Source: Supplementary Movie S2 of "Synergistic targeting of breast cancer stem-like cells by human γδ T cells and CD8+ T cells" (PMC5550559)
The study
The authors use breast cancer stem cell-like (CSC-like) cells, sorted from ras-transformed human mammary epithelial (HMLER) cells, to study their interactions with human CD8+ T cells and γδ T cells in culture.

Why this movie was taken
It is one of three matching films that differ in how the target cells were pretreated. Here the targets, CSC-like cells transduced to express the influenza antigen FluM1, had 100 U/ml IFN-γ for 24 hours. They were plated on fibronectin-coated chamber slides; the paper describes CSC-like cells as mesenchymal in appearance. Human CD8+ T cells specific for FluM1 were loaded with the calcium dye Fura-2 and added. Colour on the T cells reports intracellular calcium (340:380 nm ratio); no colour key is printed, but blue to red probably means low to high. The grey background appears to be transmitted light. Single panel. Cells were illuminated every 10 s; playback is 12 images per second. No clock or scale bar.

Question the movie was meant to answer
How does calcium in the T cells behave over time with these pretreated targets, and what, if anything, happens to the target cells?

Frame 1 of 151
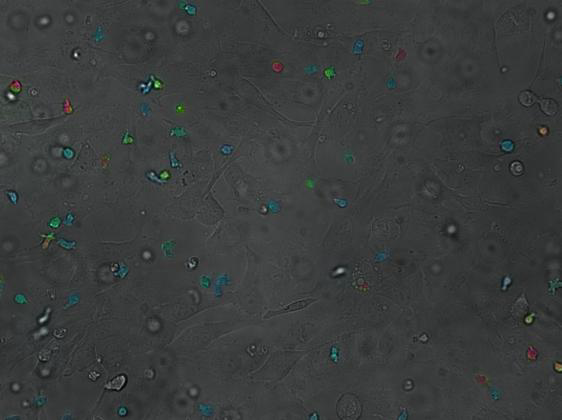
FluM1-specific CD8+ T cells are searching a layer of CSC-like targets for cells that present their peptide on MHC class I. In T cells generally, receptor recognition activates PLCγ. The IP3 it makes empties the ER calcium store, and STIM then opens Orai channels, so calcium stays raised while signalling continues. That calcium helps halt the T cell, build the synapse and release perforin and granzymes. IFN-γ usually increases antigen processing, MHC class I and ICAM-1, though it can also raise inhibitory PD-L1. The film therefore asks whether pretreated targets trigger strong, lasting calcium signals and are then damaged.

At this point the T cells are mixed: most have a low to intermediate Fura-2 ratio, probably near rest, while a minority are already high. Those few may have engaged antigen before filming began, but a single frame cannot exclude stressed or leaky cells. Many T cells are elongated or irregular, as crawling lymphocytes are, and others are round. The targets are mostly thin, widely spread and drawn into long processes, fitting their mesenchymal character and firm adhesion to fibronectin. A few large cells are rounded, including a joined pair that is possibly dividing, so rounding alone cannot yet be read as killing.

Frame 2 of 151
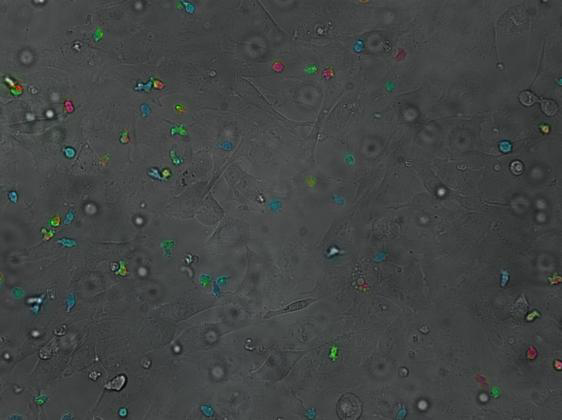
A subset of the T cells is raising cytosolic calcium, probably because receptors have just recognised FluM1 on target surfaces. Several cells that were low now have an intermediate ratio, and one pressed against a small rounded body has gone from low to mixed intermediate and high. Others have climbed from intermediate to high. If neighbouring frames are about 10 s apart, this speed fits IP3-driven store release followed by Orai entry, which in T cells generally begins within seconds of receptor engagement.

The response is not uniform: about half the T cells stay low, round and elongated ones alike, and most of those that began high remain high, although at least one eases to intermediate. That argues against a simple shift of the whole field, although the ratio can be uneven at the edges of moving cells. Adhesion or handling could also cause brief rises, so persistence matters.

The targets keep their spread shapes, and the joined rounded pair is unchanged, so no killing is visible yet.

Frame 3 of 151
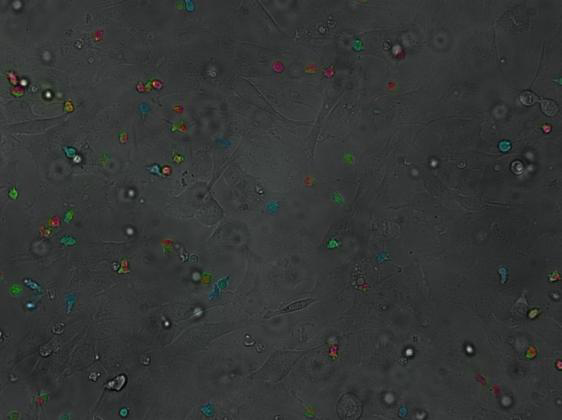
Calcium signalling is spreading through the T-cell population. Many cells that were intermediate now have high ratios, and several that were low have reached intermediate, including crawling cells in the cluster left of centre. In a touching pair, the round T cell climbs to high while its elongated partner stays low, so this rise is set cell by cell and does not simply pass between neighbours. Probably more receptors are finding FluM1, with Orai entry building on store release.

The rise is now so widespread that a shared trigger, such as settling onto fibronectin or integrin contact, could contribute; matched controls would be needed to separate that from antigen recognition. One T cell that began high has eased to a lower, mixed ratio, so early signals are not all fixed plateaus. Split high and intermediate halves within a crawling cell may be motion between the two exposures.

The targets remain spread and the joined rounded pair is unchanged, so calcium is rising without visible target damage.

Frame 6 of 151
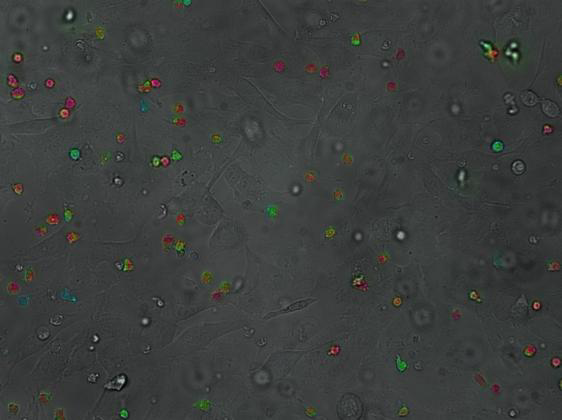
Calcium signalling now dominates the T-cell population: over roughly 30 s, most cells that had a low ratio have climbed, several passing through intermediate to high, and many hold there. This fits Orai entry sustaining the initial store release. The elongated, low partner in the touching pair rises to intermediate and then rounds up, and other crawling cells also become compact. Raised calcium generally stops T-cell crawling, so these cells are probably pausing on targets.

Signals are not all plateaus. One cell in the left cluster goes from intermediate to mixed high and back, another high cell eases to intermediate, and a few stay low.

Some T cells are still settling from suspension and already have high ratios when they come into focus. They may respond within seconds of contact, but calcium raised before landing would give the same picture, which weakens antigen recognition as the sole explanation.

The targets stay spread and the rounded pair is unchanged, so there is no visible killing.

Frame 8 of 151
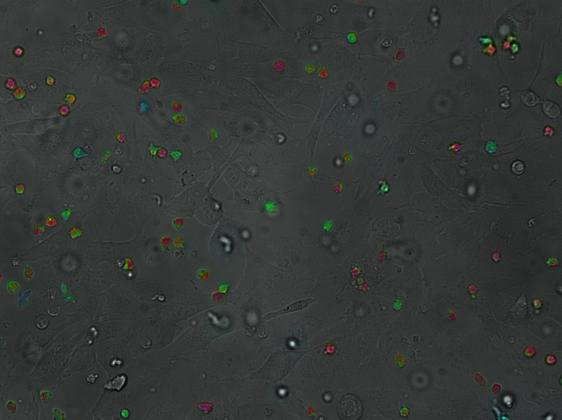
Calcium signalling is becoming less synchronous: over about 20 s, several T cells bring a high ratio back down while others rise. Near the left edge, two high cells fall to intermediate one after the other while a touching neighbour stays high, and several in the centre also decline, so this is not a uniform loss of signal. Probably SERCA and plasma-membrane pumps are clearing calcium as store release wanes or Orai entry slows, giving transients or oscillations in these cells. One crawling cell near the bottom jumps from low-intermediate to high, while another peaks briefly and falls, so brief contacts are possible. My earlier description of widespread holding now fits only part of the population.

A cell settling near the round low cell goes from mixed to high as it lands, but another newcomer lands low-intermediate, so arrival does not always come with high calcium. A persistently low cell changes from round to elongated, consistent with continued searching. Targets remain spread, with no visible killing.

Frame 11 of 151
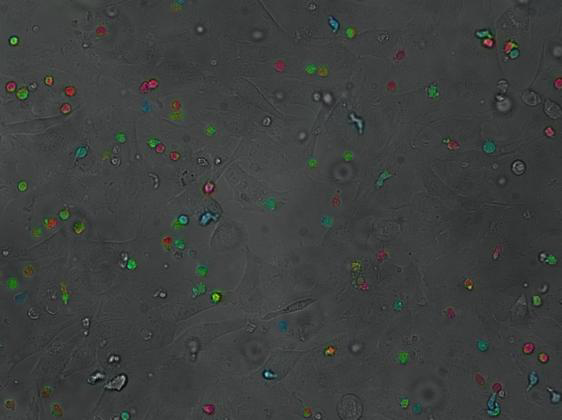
Calcium is falling back in many of the T cells that responded early, while new arrivals supply a fresh resting pool. Over about 30 s, falls outnumber rises about two to one, and several central cells slide stepwise from mixed or intermediate ratios to low-intermediate, one from partly high. Probably pumps now outpace Orai entry because receptor signalling was brief or weak. The decline is still cell by cell: the right-hand member of a left-central trio climbs from intermediate to high and holds, its middle neighbour stays high, and one cell in the left cluster dips to intermediate before partly rising again, suggesting oscillation.

Most T cells settling from suspension, some already elongated, now come into focus with low ratios, and two stay low for about 20 s after landing. One newcomer appears high. Settling alone therefore does not force a rise. A brief trigger shared across the dish remains possible: in the matching film with untreated targets, T cells that appeared at different times rose together about 2 min after filming began, so these newcomers may simply have missed such an event. The first wave is thus weak evidence for antigen recognition.

The bridged pair of rounded targets draws together and its thin bridge fades, as daughters respreading after division would. No target shows clear damage.

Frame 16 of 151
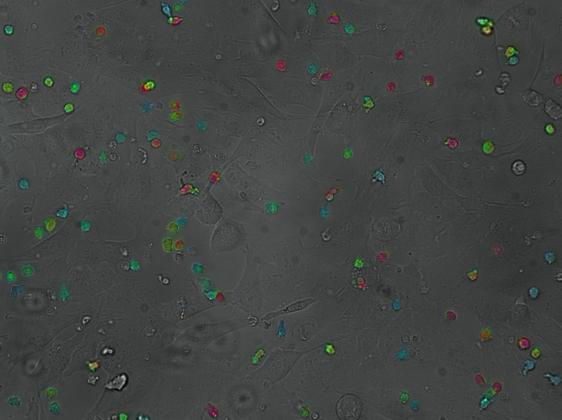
Calcium is now falling in far more T cells than it is rising, as the first shared wave subsides and separate pulses appear. Of about 70 T cells followed over these 50 s, some 27 fall clearly and 10 rise. Probably pumps clear calcium wherever receptor signalling is not sustained. An elongated, low T cell in the upper centre spikes to high, then falls to intermediate within about 30 s while becoming more compact. A round low cell on the right does much the same over about 40 s.

Other cells are only now triggering. The persistently low, tailed cell on the left passes through intermediate to high within about 20 s, rounds up and stays high to the end of the interval. A low cell crawling beside a central target turns high only after moving along it, consistent with search then recognition. Nearby, a high cell dips to intermediate and rebounds, supporting oscillation. These opposite changes mean that a field-wide drop cannot explain the falls.

Two neighbouring central targets, flat at first, are becoming smooth and dome-shaped with sharper outlines. No T cell sits on the lower one, so this could be mitotic rounding or loosened adhesion and need not be killing. No target shows clear damage.

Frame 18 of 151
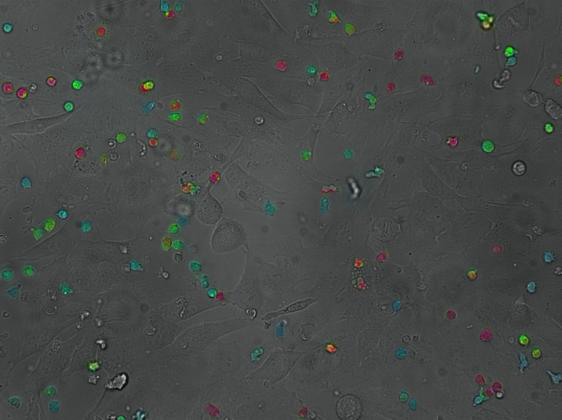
Several T cells that had come down from their first response are firing again, so many of those falls were troughs between spikes and not the end of signalling. In the upper-left group, the far-left cell climbs from intermediate to high over about 20 s, and a nearby round cell stays intermediate and then jumps to high within about 10 s. Their always-high neighbour is unchanged, while the cell at the tip of the spread target keeps sinking. Probably renewed IP3-driven store release, backed by Orai entry, starts each new spike in cells still touching antigen.

Rise speed varies: a T cell against the granular target right of centre goes from intermediate to high in about 10 s, whereas several low cells in the left half only creep to intermediate. One high cell at lower right falls to intermediate over the same 20 s, and a central-cluster cell also declines, again arguing against a field-wide shift. The targets, including the rounded pair, show no clear new damage.

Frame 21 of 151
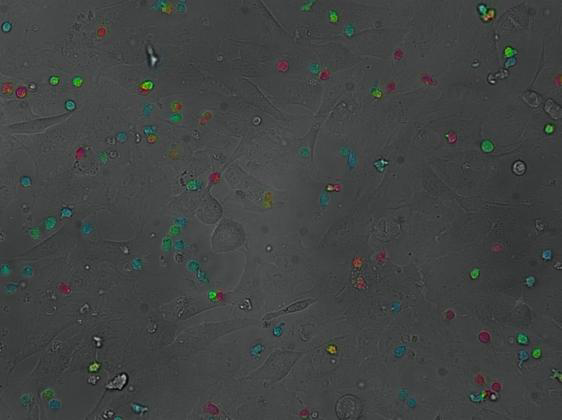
The T cells are now split between repeated calcium pulses and sustained signalling, and more early responders are falling than rising. In the upper-left group, the cell that had just fired again drops from high to intermediate within about 20 s, while its always-high neighbour barely changes. Against the granular target right of centre, one T cell dips to intermediate and is back near high within 30 s. That speed suggests pulsed store release cleared by pumps, with signalling renewed before full recovery.

In the lower-left region, a low cell rises to high within 20 s and holds, while cells in the nearby left cluster and central column sink together. Another T cell crawls up beside a high cell, rising gradually to intermediate, and a newcomer lands low and stays low for 10 s, consistent with search preceding triggering.

The targets, including the granular one and the rounded pair, show no clear new damage.

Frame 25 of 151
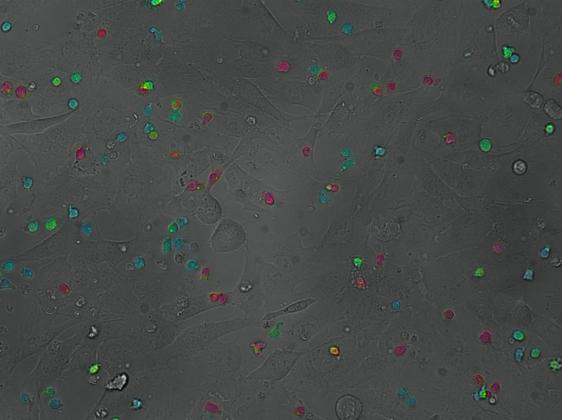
A fresh set of T cells is triggering, and this time most jump from low or intermediate to high and stay there. Beside the rounded target pair, one T cell goes from low-intermediate to high within about 10 s and holds for the remaining 30 s, and another just beyond the pair also turns high and holds. A cell along a slender central target process and two low cells farther down pass through intermediate to high over about 20 s. Probably store release starts these rises and Orai entry sustains them, though 30 s is too short to call plateaus. The tilt towards decline in my last note was therefore temporary.

Against the granular target, one T cell falls steadily from high to intermediate while its partner stays high, and the low central column barely responds, so signalling remains cell-specific. A high-calcium cell above the rounded pair elongates along a target process, so high calcium does not keep every T cell compact. The targets show no clear new damage.

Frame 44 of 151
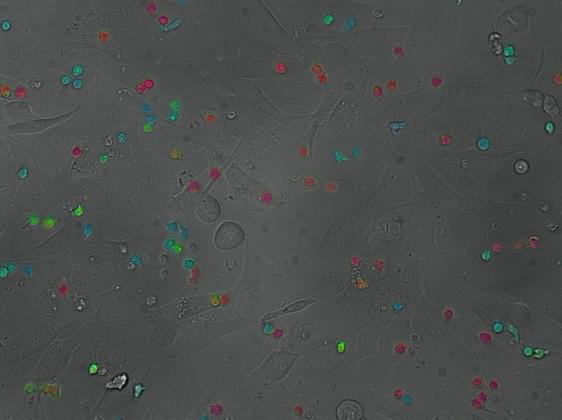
Many T cells have now locked into sustained calcium signalling: over about 3 min, those along the central target process, above the rounded target pair and around the lower-right targets stay high and barely move. Probably Orai entry is matching pump clearance while receptors stay engaged, so several of the rises I could not yet call plateaus now qualify. Leaky or dying T cells could also stay high, though steady positions fit an antigen stop signal.

Recruitment continues. Beside a high central cell, a low neighbour passes through intermediate to high in about a minute, and mixed groups at upper left and lower right become uniformly high and hold. Other cells still pulse: one below the rounded pair drops within 30 s, and a high cell is back there by the end. The left cluster sinks, then three cells rise together to intermediate in the last 30 s. Low cells remain more elongated and mobile.

The lower cell of the rounded pair is rounder but intact, and I see no clear killing.

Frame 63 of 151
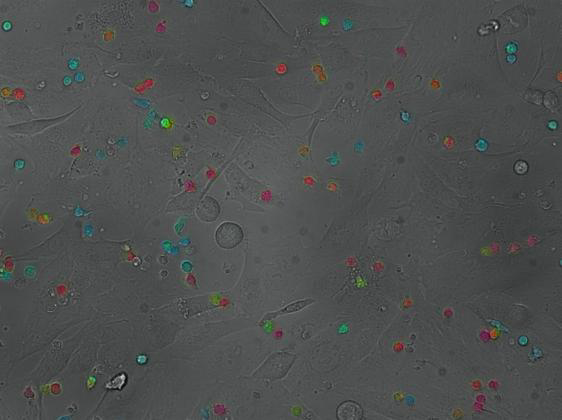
The T cells are still being recruited, but several calcium plateaus are now weakening. In the left-hand trio that had reached intermediate, two touching cells turn high one after the other within about a minute and then ease back over the next two, while the third falls low and stays there. A low cell crawling just below them turns high within about 30 s and holds, and a lower-left pair also moves from intermediate to sustained high. Probably each T cell's own receptor engagement sets its balance of Orai entry against pump clearance.

Other high cells soften, including one on the granular target, so some signals I called locked are slowly waning. Other plateaus break into pulses: one T cell well above the rounded pair stays high for about a minute and a half, then dips and recovers about every 40 s, and one in the upper centre dips near 14 of these 19 frames and is back within about 20 s. Many remain high.

A target near the top, under a high-calcium T cell, changes from smooth to densely granular, while the undamaged spindle-like cell at the left stays about the same. Focus is therefore an unlikely cause, and early granzyme-driven injury is probable. In the rounded pair the upper cell withdraws its neck and the lower contracts into a smooth sphere. Neither breaks up, and no target has yet collapsed.

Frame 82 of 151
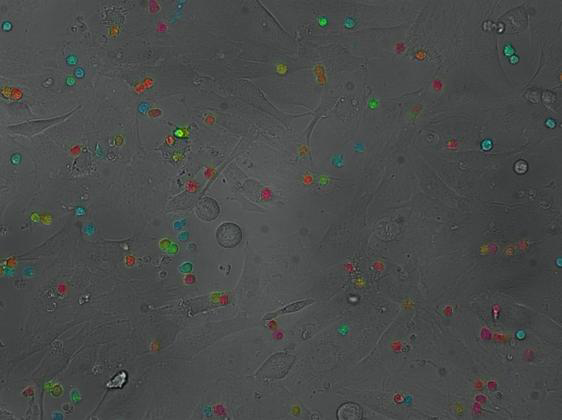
The T cells keep being recruited, and several targets in contact with them now look stressed. In the upper-left group, low crawling cells beside an intermediate T cell turn high within about 30 s. Two stay high for most of the next 2.5 min, as expected if Orai entry sustains the signal. At lower right, two mobile low cells also become high and more compact late in the interval. By contrast, a crawling cell left of the rounded pair rises only to intermediate before returning low, and the pair beside it pulses, so some contacts probably fail to sustain signalling.

Beneath the newly recruited upper-left group, the target surface becomes clumped and granular. Another target below a persistently high T cell shows coarser dark granules, while the nearby spindle-shaped target is unchanged. This local pattern makes focus alone less likely and fits early injury, perhaps from granzyme delivery, but death is not shown. The rounded pair remains intact.

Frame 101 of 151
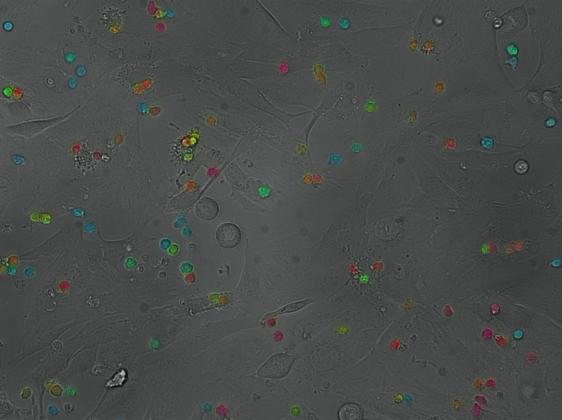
The targets' injury is becoming more convincing, and it is concentrated under signalling T cells. A low T cell crawls up to the granular left-hand target, turns high within about a minute and holds for the next two, joining another high cell there. That target becomes coarser and more sharply outlined. The one beneath the upper-left group also darkens, clumps and draws into a ragged edge, and similar patches emerge around T cells elsewhere. Granzymes entering through perforin pores probably drive this collapse, though no death marker confirms it. The spindle-shaped target and the rounded pair remain intact.

Other T cells are losing their plateaus. One left of the pair falls from high to low-intermediate over about 2 min, and one to its right holds high, then drops within the last minute. Orai entry probably slows as receptor engagement weakens; since neither sits on an obviously collapsing target, target death need not be the cause.

Several others oscillate. The T cells on the slender process above the pair and in the upper centre each peak about every 60 s, and one on the right pulses at a similar pace, probably as store release and Orai entry alternate with refilling and pump clearance. Most other T cells do not follow that rhythm, so it belongs to individual cells.

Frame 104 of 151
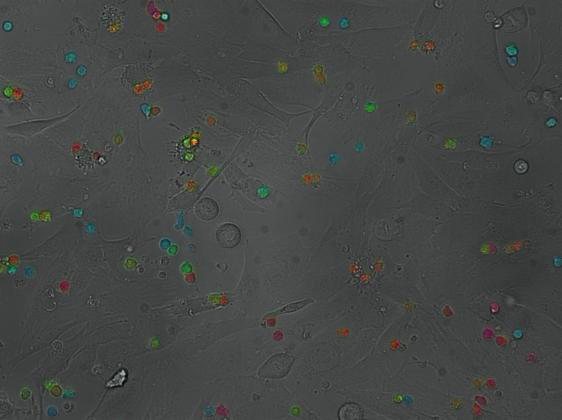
Several T cells pass through another turn of regular calcium oscillation, so the falls seen here are troughs between pulses and need not mean that signalling has ended. The T cell on the slender target process above the rounded pair is high, then falls to intermediate within about 20 s and lower still by 30 s. A high cell in the upper centre declines at the same time, and one on the right falls to intermediate within about 20 s. All three were pulsing during the previous few minutes, at intervals near one minute. In Jurkat T cells, receptor-driven oscillations need both ER release through IP3 receptors and calcium entry through STIM-gated channels (PMC10641176); a similar cycle is probable here, with pumps making each fall.

Against the granular target right of centre, a T cell climbs from intermediate to high in about 20 s, joining high neighbours; it too has been pulsing about every 70 s. A cell lower down also rises. These opposite changes rule out a field-wide drop and show that signalling persists on a granular, probably injured target. Injured targets show no clear further change over 30 s, and the rounded pair remains intact.

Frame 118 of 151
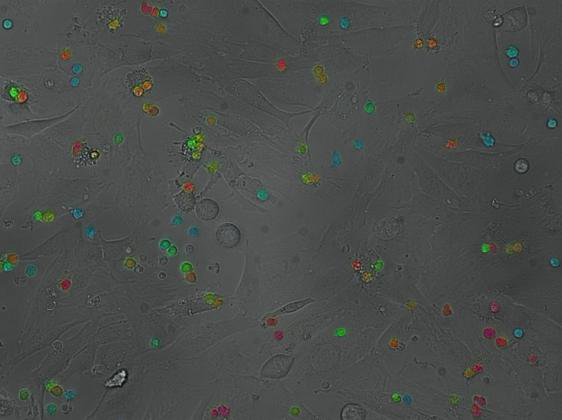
A target beside the rounded pair now collapses, the clearest sign of killing so far. At the start it is spread, with a long slender process; within about a minute its body is rounding up, and by the end, over 2 min in all, the process has largely withdrawn and the body is a compact, lumpy ball. Probably granzymes have activated caspases, so adhesions release and actomyosin contracts, though no death marker confirms it. The T cell on its body pulses throughout, dipping to intermediate and returning to high, and the one on its process keeps peaking about once a minute as the process is lost. Calcium signalling in the attached T cells therefore continues through the collapse.

Injured targets at upper left draw in and become more sharply outlined under signalling T cells. Recruitment continues there: one low crawling cell passes through intermediate to high in under a minute. The rounded pair and spindle-shaped targets remain intact, so killing is selective.

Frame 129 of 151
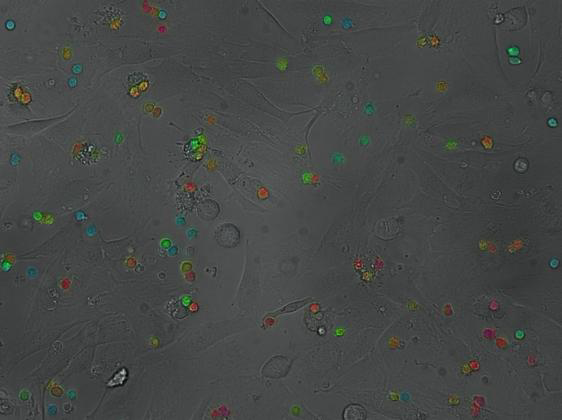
Killing is spreading: two more targets round up under signalling T cells, so the earlier collapse was not an isolated event. The elongated target below the rounded pair, which carries a clump of settled debris, shortens into a lumpy ball, mostly in the second half of these roughly 110 s, while one of its two T cells swings between intermediate and high. Beside the spindle-shaped target, a thin, barely visible cell draws up into a rounded body, apparently carrying its high-calcium T cell inward. Probably caspase-driven actomyosin contraction and adhesion loss pull both in, although rounding alone does not prove death. The previously collapsed target becomes more ragged and knobbly, suggesting apoptotic blebbing, as its T cell keeps pulsing.

A T cell on the elongated target above the pair, which had lost its long plateau and sat low, fires again: it passes through intermediate to high within about 40 s, dips once and returns to high. Lost signalling is therefore reversible, probably because receptors re-engage. A neighbour spikes for only 20–30 s, and others fall. The rounded pair and spindle-shaped target remain intact, so killing is still selective.

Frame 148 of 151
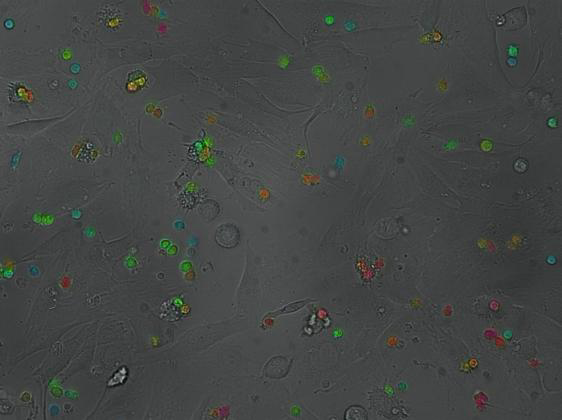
The killed targets are moving from rounding to breakup. The target beside the spindle-shaped cell, which had only just rounded up, bulges and then splits into bright, separate lobes, mostly in the last minute of these roughly 190 s, while its attached T cell stays mostly high, with a brief dip about halfway. Probably caspases have weakened the cortex, and actomyosin pressure drives apoptotic blebbing. Another target is newly injured: near the bottom, a barely visible cell becomes a granular, ragged mass within about a minute, although its two T cells are only low to intermediate by then, so injury need not coincide with high calcium.

Pulsing persists on damaged and undamaged targets. The T cells on the first collapsed target's neighbour and above the rounded pair swing between intermediate and high within about 30 s, probably because repeated store release alternates with pump clearance. Two low T cells in the upper centre turn high, then ease back, and another there peaks for about 2 min before falling. The rounded pair and spindle-shaped target remain intact, the latter despite a persistently high T cell, so sustained calcium does not guarantee killing within this period.

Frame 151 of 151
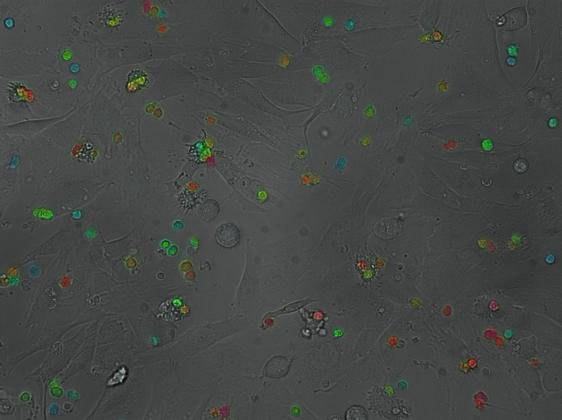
The T cells are still firing separate calcium pulses as filming ends, including on dying targets. On the collapsed target beside the rounded pair, a T cell jumps from intermediate to high within about 10 s and then eases slightly, while one on the damaged target just above climbs stepwise to high over about 30 s. Conversely, a T cell on the target to their right drops from high to intermediate within 10 s, and a lower-left cell falls to low. Probably receptor-driven store release and Orai entry restart each pulse, and pumps end it, so target collapse does not immediately silence T cells.

The broken-up target beside the spindle-shaped cell keeps rearranging its lobes under a high-calcium T cell, consistent with ongoing apoptotic blebbing. The spindle-shaped target and rounded pair remain intact.

Overall, mixed pulses and plateaus preceded delayed, selective target collapse, probably killing. How much IFN-γ contributed requires the matched films.

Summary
FluM1-specific T cells turn target recognition into calcium signals, probably by store release followed by Orai entry, and can then deliver cytotoxic granules. Timings assume one frame per 10 s. Most early T cells raised calcium within 50 s (frames 2–6), then many fell back by 150 s (frames 8–16), giving way to asynchronous pulses as newcomers landed low. From about 4 to 7 min many cells held plateaus; some later waned, ended within a minute, or broke into pulses about 60–70 s apart (frames 76–140). One target was clearly granular under a high-calcium T cell by about 10 min (frames 55–63) and others by 13.5 min. Clear collapse followed by 19.5 min, and ragged or lobed breakup by 24.5 min, with several targets affected by 25 min.

Two pairs of rounded targets behave differently from the killed cells. A bridged pair near the edge draws together and flattens, perhaps daughters respreading after division. Two central targets, flat at first, round up smoothly over roughly the first 14 min; the lower one's outline narrows by about a fifth between frames 25 and 82, and neither breaks up.

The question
T-cell calcium rises quickly in most cells, then diversifies into pulses, oscillations and plateaus lasting minutes, with recruitment and re-firing continuing to 25 min (frames 2–6, 11–25, 44–63, 118–129, 148–151). Several contacted targets become granular, retract, round up and break up, probably killed (frames 55–101, 108–118, 121–129, 142–151), while others remain spread. The movie answers clearly for calcium and target shape, but only partly for mechanism: there is no death marker, antigen-negative target or calcium calibration, and some T cells arrived already high. The first wave is weak evidence of antigen recognition, because the films with untreated and γδ-medium-treated targets also begin with a shared rise and fall; with untreated targets, T cells that appeared at different times rose together. Later signals differ more: in frames 31–60 about half the T cells were high here, against under a tenth with untreated targets, and fewer of those targets look collapsed at the end. This fits sensitisation by IFN-γ, but each is one field, the untreated film's first response came later and the colour scales are unchecked. High calcium neither guaranteed collapse nor always coincided with it.

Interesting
1. The two central targets round into smooth spheres, the lower with no T cell on it, long before the target beside them collapses. Mitotic rounding is the likelier reading for the lower one: a smooth sphere in the untreated film shows a central bar like a metaphase plate. A perforin-driven balloon remains possible for the upper one, whose neck carried a signalling T cell. Confidence is moderate. Membrane and DNA labels, propidium iodide and perforin inhibition would distinguish these.

2. The spindle-shaped target stays intact under a T cell that is high for about 11 min, while its neighbour breaks up. It may resist granzymes, carry PD-L1, or receive too few hits: in a melanoma model only 40% of calcium-positive T-cell contacts coincided with, or were immediately followed by, a perforin event in the target, and sublethal damage added up over serial contacts (PMC8410835). I am confident of the difference in outcome, not its cause. Track CD107a, a granzyme reporter and PD-L1 in single targets, with PD-L1 blockade and longer filming.

3. Some T cells oscillate with a period near one minute for many minutes, and T cells keep pulsing on collapsed targets (frames 118–151). Remaining peptide–MHC may sustain signalling and delay detachment, limiting serial killing. The rhythm is well supported; that interpretation is a guess. Add MHC-I-blocking antibody after collapse and pair calcium imaging with a caspase reporter to time detachment.

